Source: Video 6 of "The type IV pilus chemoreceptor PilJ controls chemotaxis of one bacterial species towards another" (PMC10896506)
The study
The authors ask whether the bacterium Pseudomonas aeruginosa uses a chemosensory system, Pil-Chp, to steer its surface movement by type IV pili (twitching) in response to peptides secreted by another species, Staphylococcus aureus. They delete or alter genes of the system and film single cells, with or without S. aureus.

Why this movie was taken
It shows a mutant lacking pilK, the gene for an enzyme predicted to add methyl groups to PilJ, the putative receptor of the system. The mutant is alone here (monoculture, no S. aureus). It is one of two monoculture movies of this mutant. Cells lie between a glass coverslip and an agarose pad and are filmed in phase contrast with a 100x objective; bacteria appear dark and there is no fluorescent marker. Single panel. Images were taken every 1 s, but the movie shows every 40th, so frames are about 40 s apart. The printed clock (h:min:s) runs from 3:00:00 to 6:00:01 after inoculation. Scale bar 10 µm.

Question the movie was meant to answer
How do cells lacking pilK grow and move on a surface when no other species is present, and do they stay together or not?

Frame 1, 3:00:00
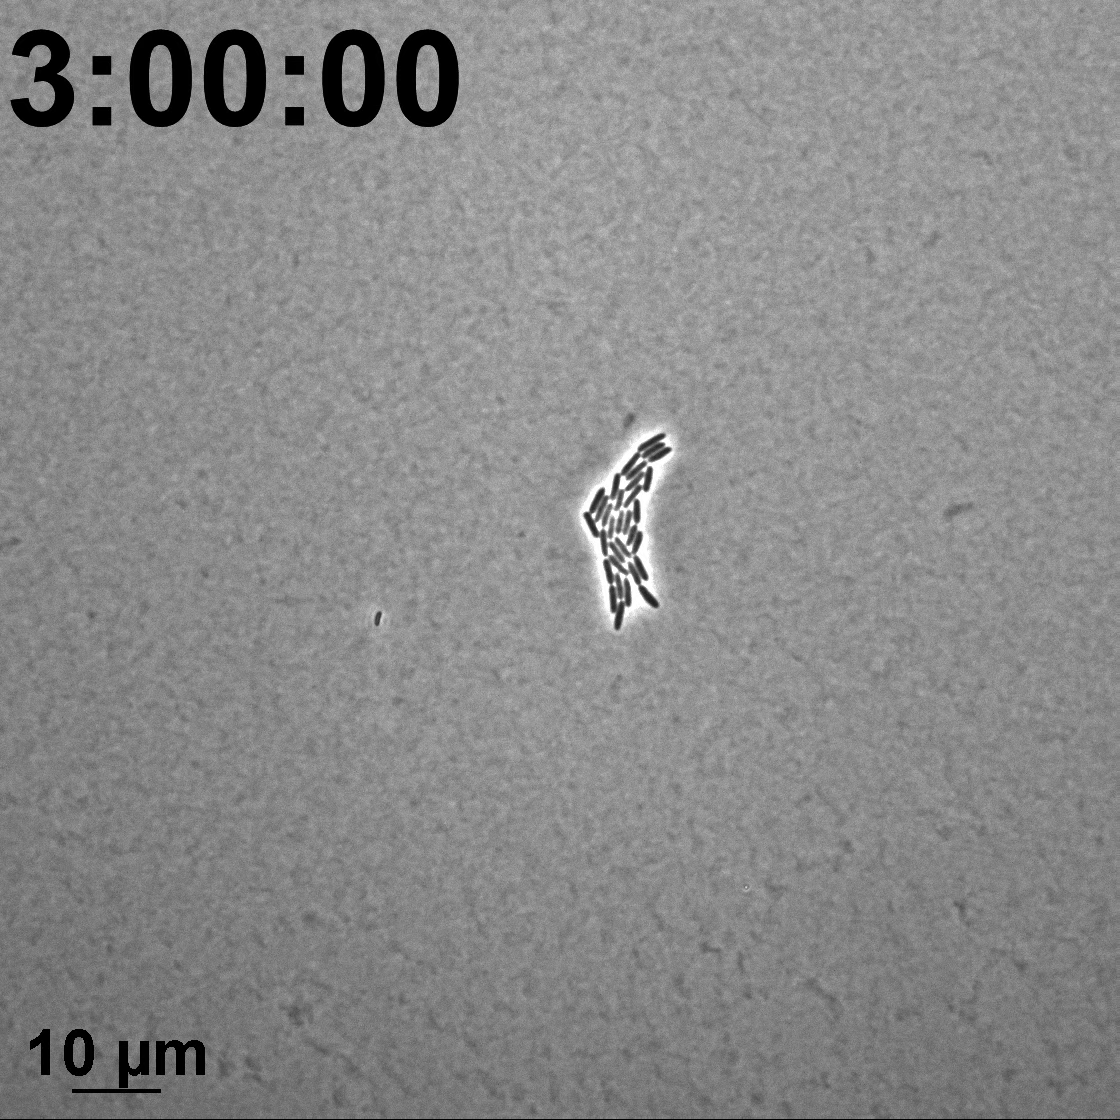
Pseudomonas aeruginosa crawls over surfaces by twitching: type IV pili extend from a cell pole, attach and retract, dragging the rod along. The Pil-Chp system is known to tune this machinery. Its putative receptor, PilJ, is thought to signal through a kinase to response regulators that affect pilus extension and cAMP levels. By analogy with flagellar chemotaxis, methyl groups added by PilK and removed by ChpB would reset PilJ's sensitivity, allowing cells to adapt. Without pilK, PilJ is probably undermethylated, which could alter its signalling. With no S. aureus peptides present, this movie tests the mutant's baseline: whether its cells grow as a cohesive group or leave it.

At 3 h the mutant forms one compact microcolony of roughly 30 rods, in a single layer under the agarose. If a single cell founded it, that means about five divisions in three hours, so growth looks healthy. Most rods lie side by side or end to end with their neighbours, as expected when daughters elongate and push one another in a confined plane. The bent, elongated outline suggests that the group has not simply expanded as a disc. Apart from a short object well away, possibly a cell, no rods lie outside, so there is no clear sign of dispersal yet. A still frame cannot show whether the pili are active.

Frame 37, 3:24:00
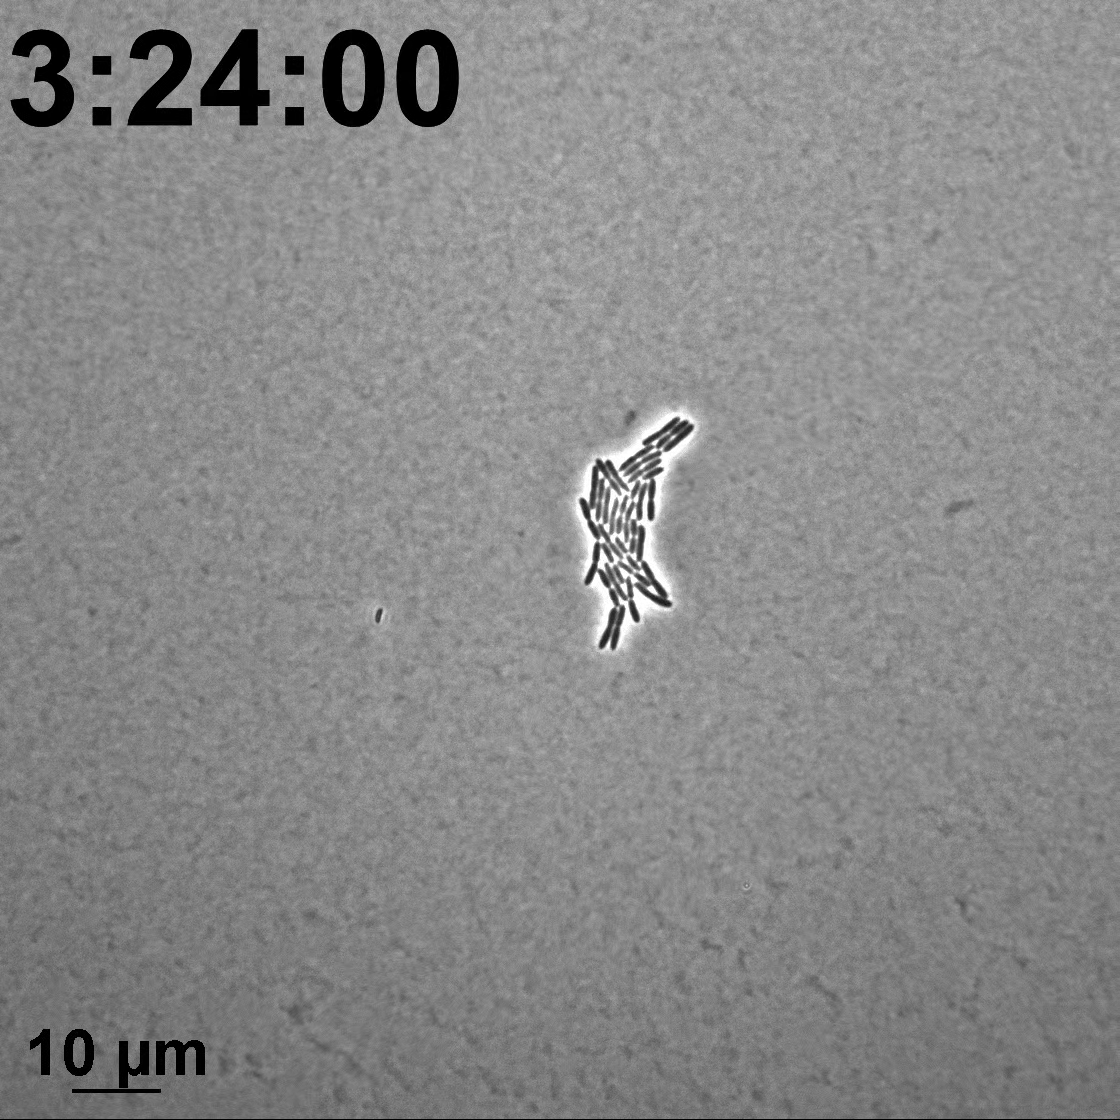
The mutant cells are growing and dividing, and the microcolony is expanding mainly by mutual pushing. Rods lengthen and the colony gains cells over 24 minutes, reaching perhaps 45, so losing pilK does not visibly stop growth. Aligned rods at both ends of the bent colony advance only 2–3 µm, roughly 0.1 µm per minute. Twitching cells can cover that distance within minutes, so elongation of the cells behind them is probably enough to explain it. The middle widens as rods slide into parallel packets, while some at the margin splay outward where no neighbour confines them.

No cell leaves: even the rods at the tips stay in contact with, or right beside, their neighbours. Pili could still be making short pulls or holding cells together, but these movements cannot separate that from growth pressure. The isolated short object neither lengthens nor travels, so it is either a non-growing cell or debris, not a disperser.

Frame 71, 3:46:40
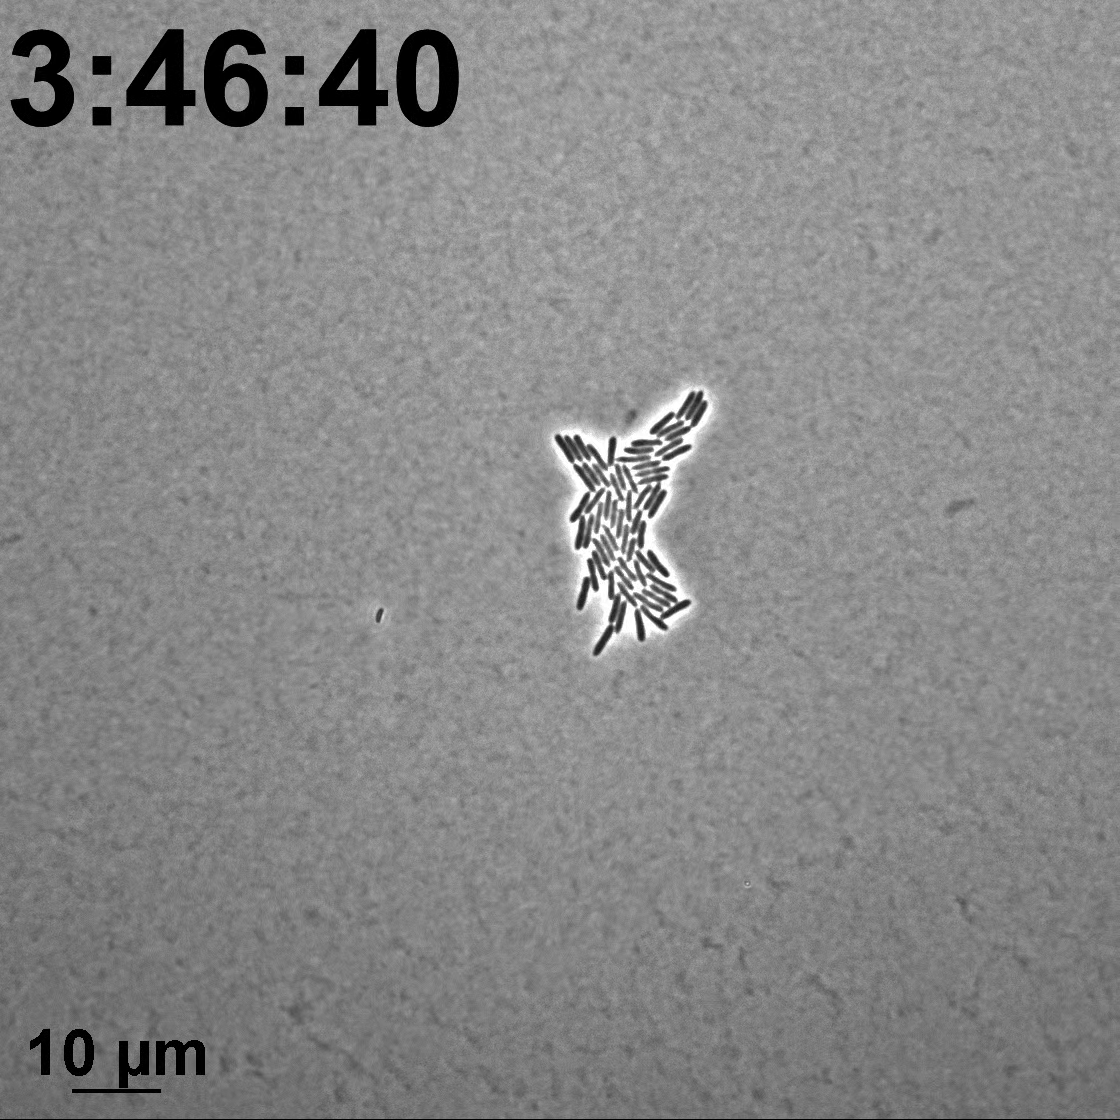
The mutant colony keeps growing, now at roughly 70 rods, but its edge advances in bursts that suggest pilus-driven pulling on top of growth. The narrow arm gains 2–3 µm within the first four minutes as its leading rods slide ahead, then largely stalls. Between 3:42:00 and 3:44:00 a side-by-side packet on the opposite shoulder surges outward by about 4 µm, giving the colony a second arm. Its outermost rod then draws back by nearly 1 µm before 3:45:20, and the arm holds there. Neighbours elongating steadily would not readily produce such starts, stops and a retreat. Twitching rods, aligned and held together by contact or pili, could move as a raft. Stored growth pressure released when a packet buckles is the main alternative. My earlier view that growth was enough therefore looks too simple.

Elsewhere, rods at the opposite end fan apart and one turns crosswise, while the rod at that tip barely advances. No cell leaves, so any motility here is collective and short-range rather than dispersal.

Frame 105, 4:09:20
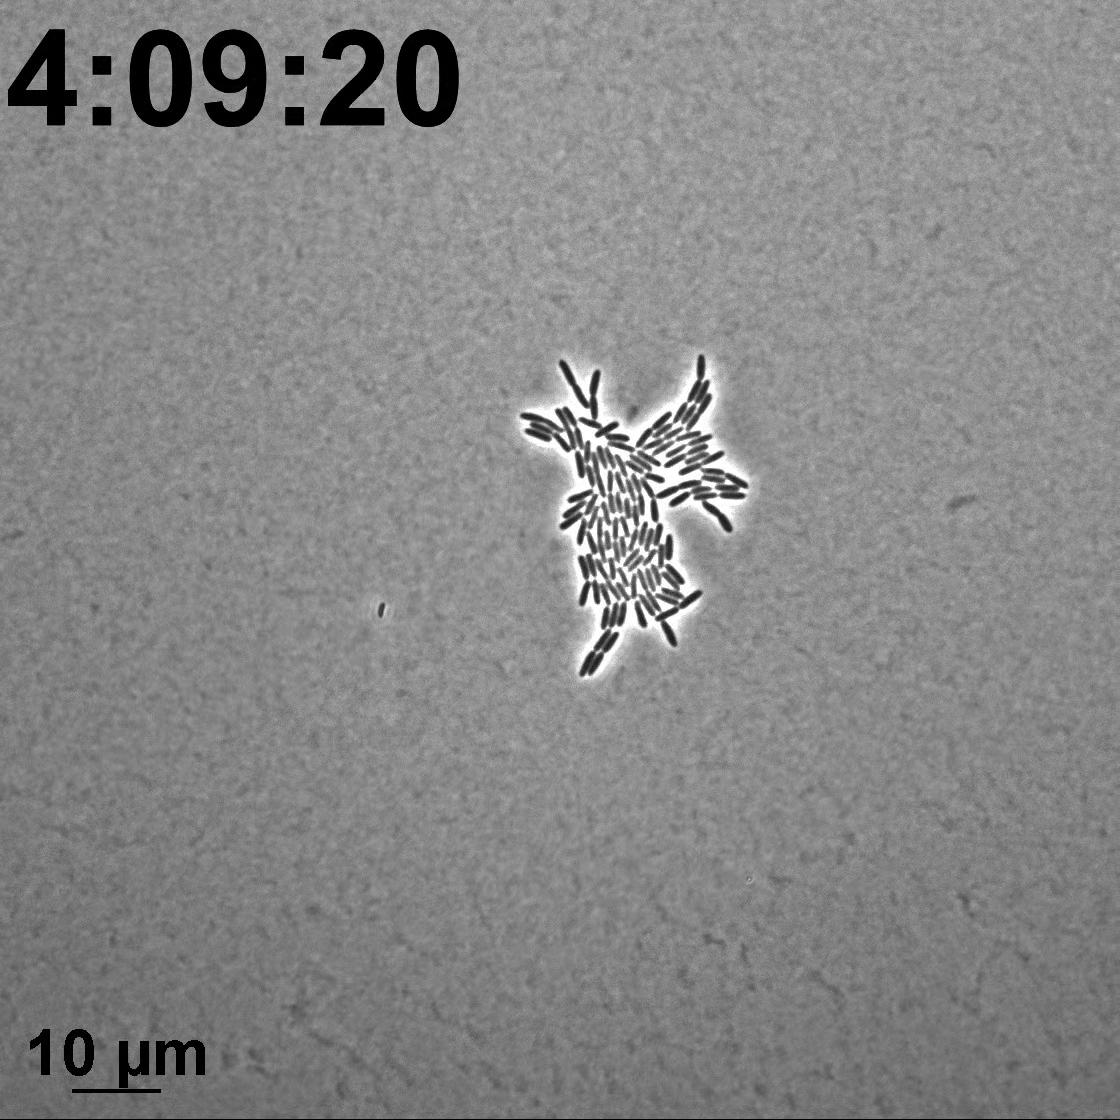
The mutant colony is opening from a compact group into several arms, and the bursts strengthen the case for pilus-driven pulling alongside growth. The edge changes modestly until 3:54. By 3:58 a packet on the flank has swung out about 5 µm to form a new arm, over 1 µm per minute, while the opposite shoulder bends outward by about 2 µm. Both then nearly stall, although division continues and the group nears perhaps 90–100 rods.

After 4:02, thin, paired or single-file rods project from between the arms, and later one rod leads the older arm by nearly 3 µm. My earlier reading that motility was collective should now include individual leaders. Probably they pull from a leading pole while contact or pili hold their followers, though buckling under growth pressure could still launch packets.

Arms emerge on several sides, giving no sign of a shared direction. Packing loosens at their bases, but every rod stays in or right beside the group, so this is fraying, not yet dispersal.

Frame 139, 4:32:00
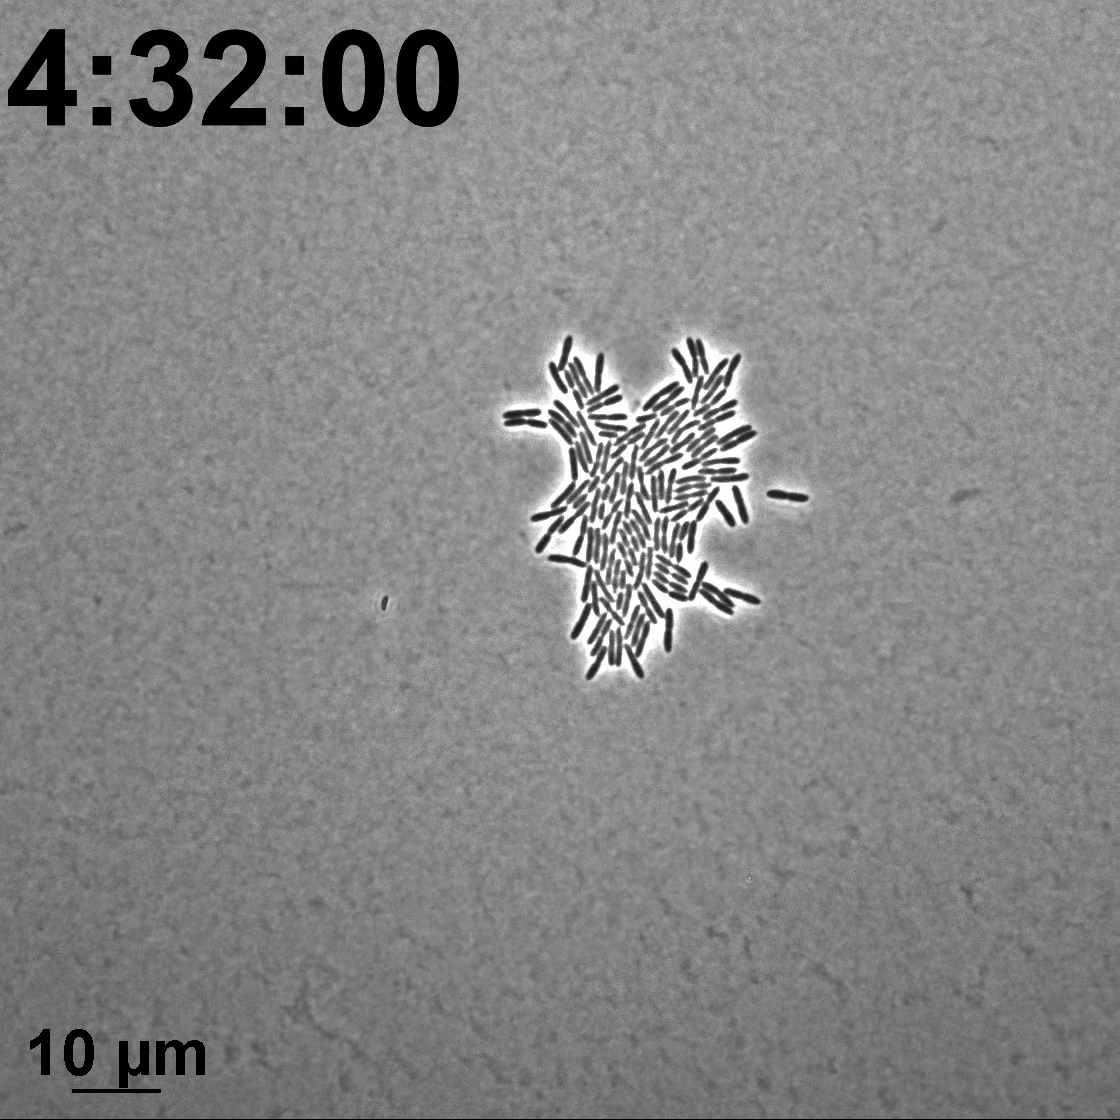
Individual mutant cells now break contact and move alone, the best evidence so far that their pili work without PilK. Two rods still touching the flank arm at 4:10:00 are detached by 4:10:40 and sit about 3–4 µm beyond it by 4:11:20. Growth pressure cannot readily push a cell across a gap in 40 s, so pilus retraction is the likelier motor.

These exits are short and apparently reversible. A rod loose between the arms at 4:16 is no longer separate by 4:20, and one that steps off a lower flank around 4:20 is back in contact by 4:22. One of the detached pair is gone by 4:28, probably back in the colony. The remaining rod lengthens and constricts as if about to divide, but hardly travels. Likewise, gaps that open inside the colony around 4:20 have mostly closed by 4:32, and packets at the shoulders rearrange rather than march outward.

Cells probably reverse pulling poles often or are drawn back by pili gripping neighbours. The group, perhaps 150 rods, therefore explores its rim without dispersing.

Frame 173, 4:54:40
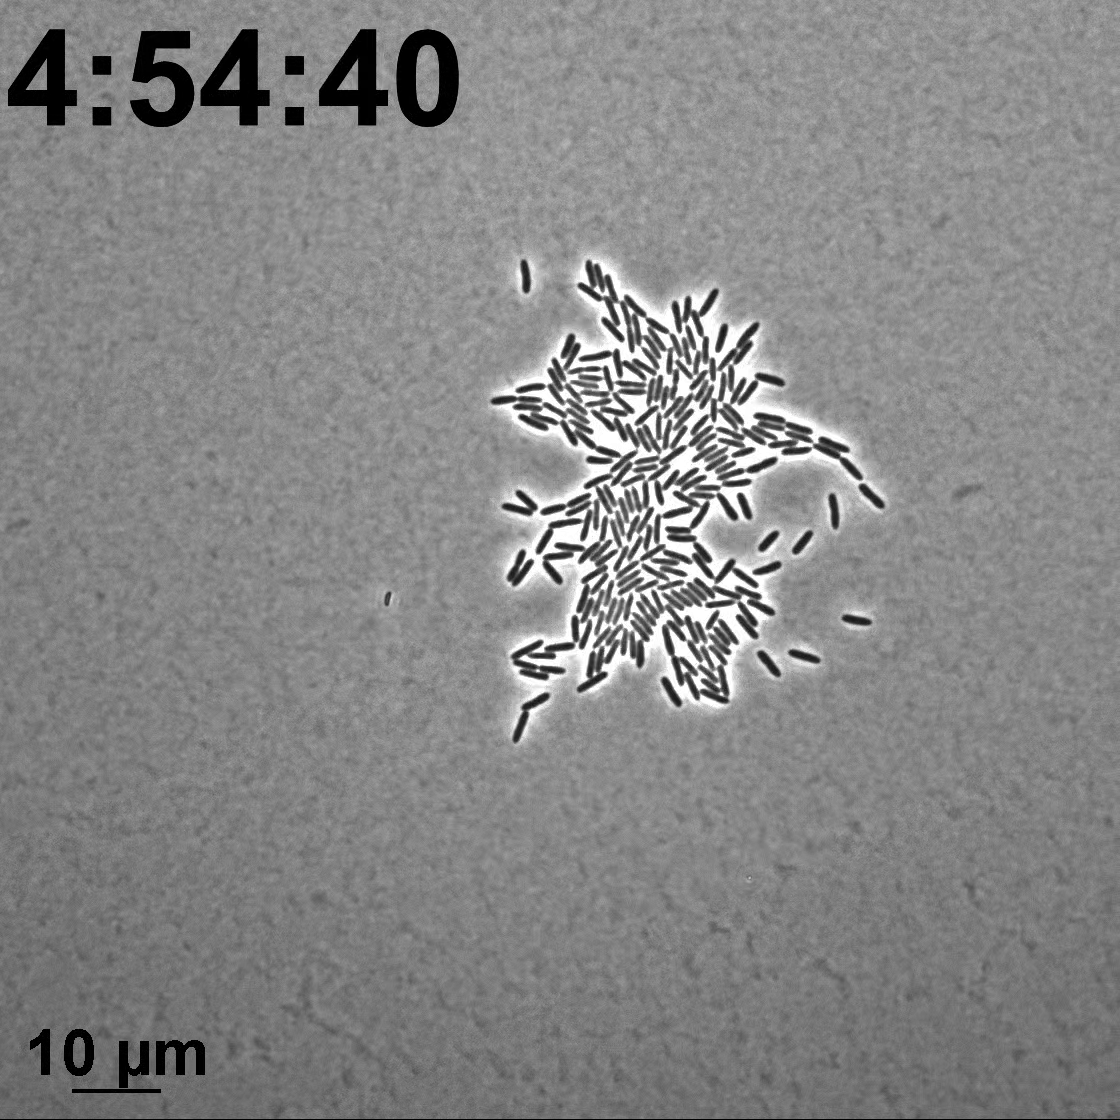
The mutant colony is now starting to disperse, so my reading that it explores its rim without dispersing held only until about 4:40. The lone flank rod is no longer separate by 4:36, another apparent return. From 4:43 rods detach on several sides, and by 4:50 roughly ten lie loose, mostly along one flank. At 4:54 the farthest is about 9 µm from the group, beyond the reach of growth pressure, so pilus retraction is the likely motor.

Collective movement continues. A flank packet pushes out from 4:39, slows, then thins into a single file about 15 µm beyond the old shoulder, its tip reaching where a lone rod had lain. Rods also bridge the cleft between the two older arms by 4:47, so cells still re-engage neighbours.

The colony, now perhaps 270 rods, loosens inside too. In earlier work, wild-type cells alone mostly expanded as rafts, and *S. aureus* secretions prompted single-cell movement (PMC6910820); whether losing PilK loosens that restraint needs the wild-type comparison.

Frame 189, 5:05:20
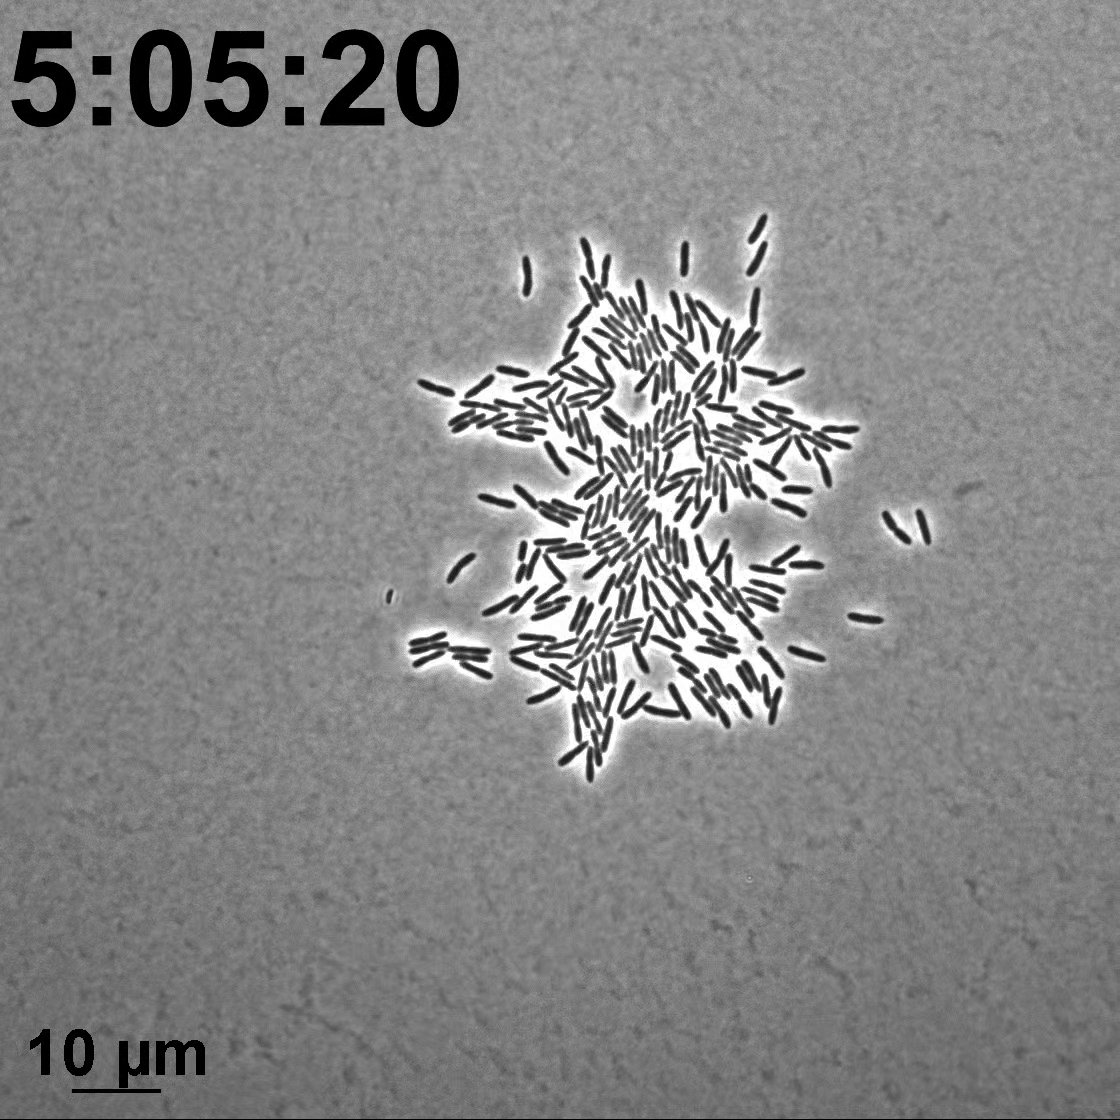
The mutant colony now exchanges cells with its surroundings as both single rods and rafts, rather than simply emptying outward. The single-file arm breaks by 4:58: its leading rods continue away while the followers draw back, leaving two rods about 7 µm from the group. A chain of two off the opposite flank disappears between 4:56:00 and 4:56:40, probably reabsorbed. A packet of about five rods separates from a shoulder by 5:00, re-links by 5:02, parts briefly again at 5:03:20, and ends as part of a broader arm. Another, about six rods, advances roughly 5 µm between 5:03 and 5:05 and detaches together, which fits pili pulling a raft held by contact or pili better than growth pressure.

Motility is intermittent: several loose rods barely travel throughout, and the separated pair halts after 5:02. Roughly ten single rods remain loose, much as before, so my "starting to disperse" overstated a turnover of exits, pauses and returns. Gaps keep opening inside as the cells rearrange.

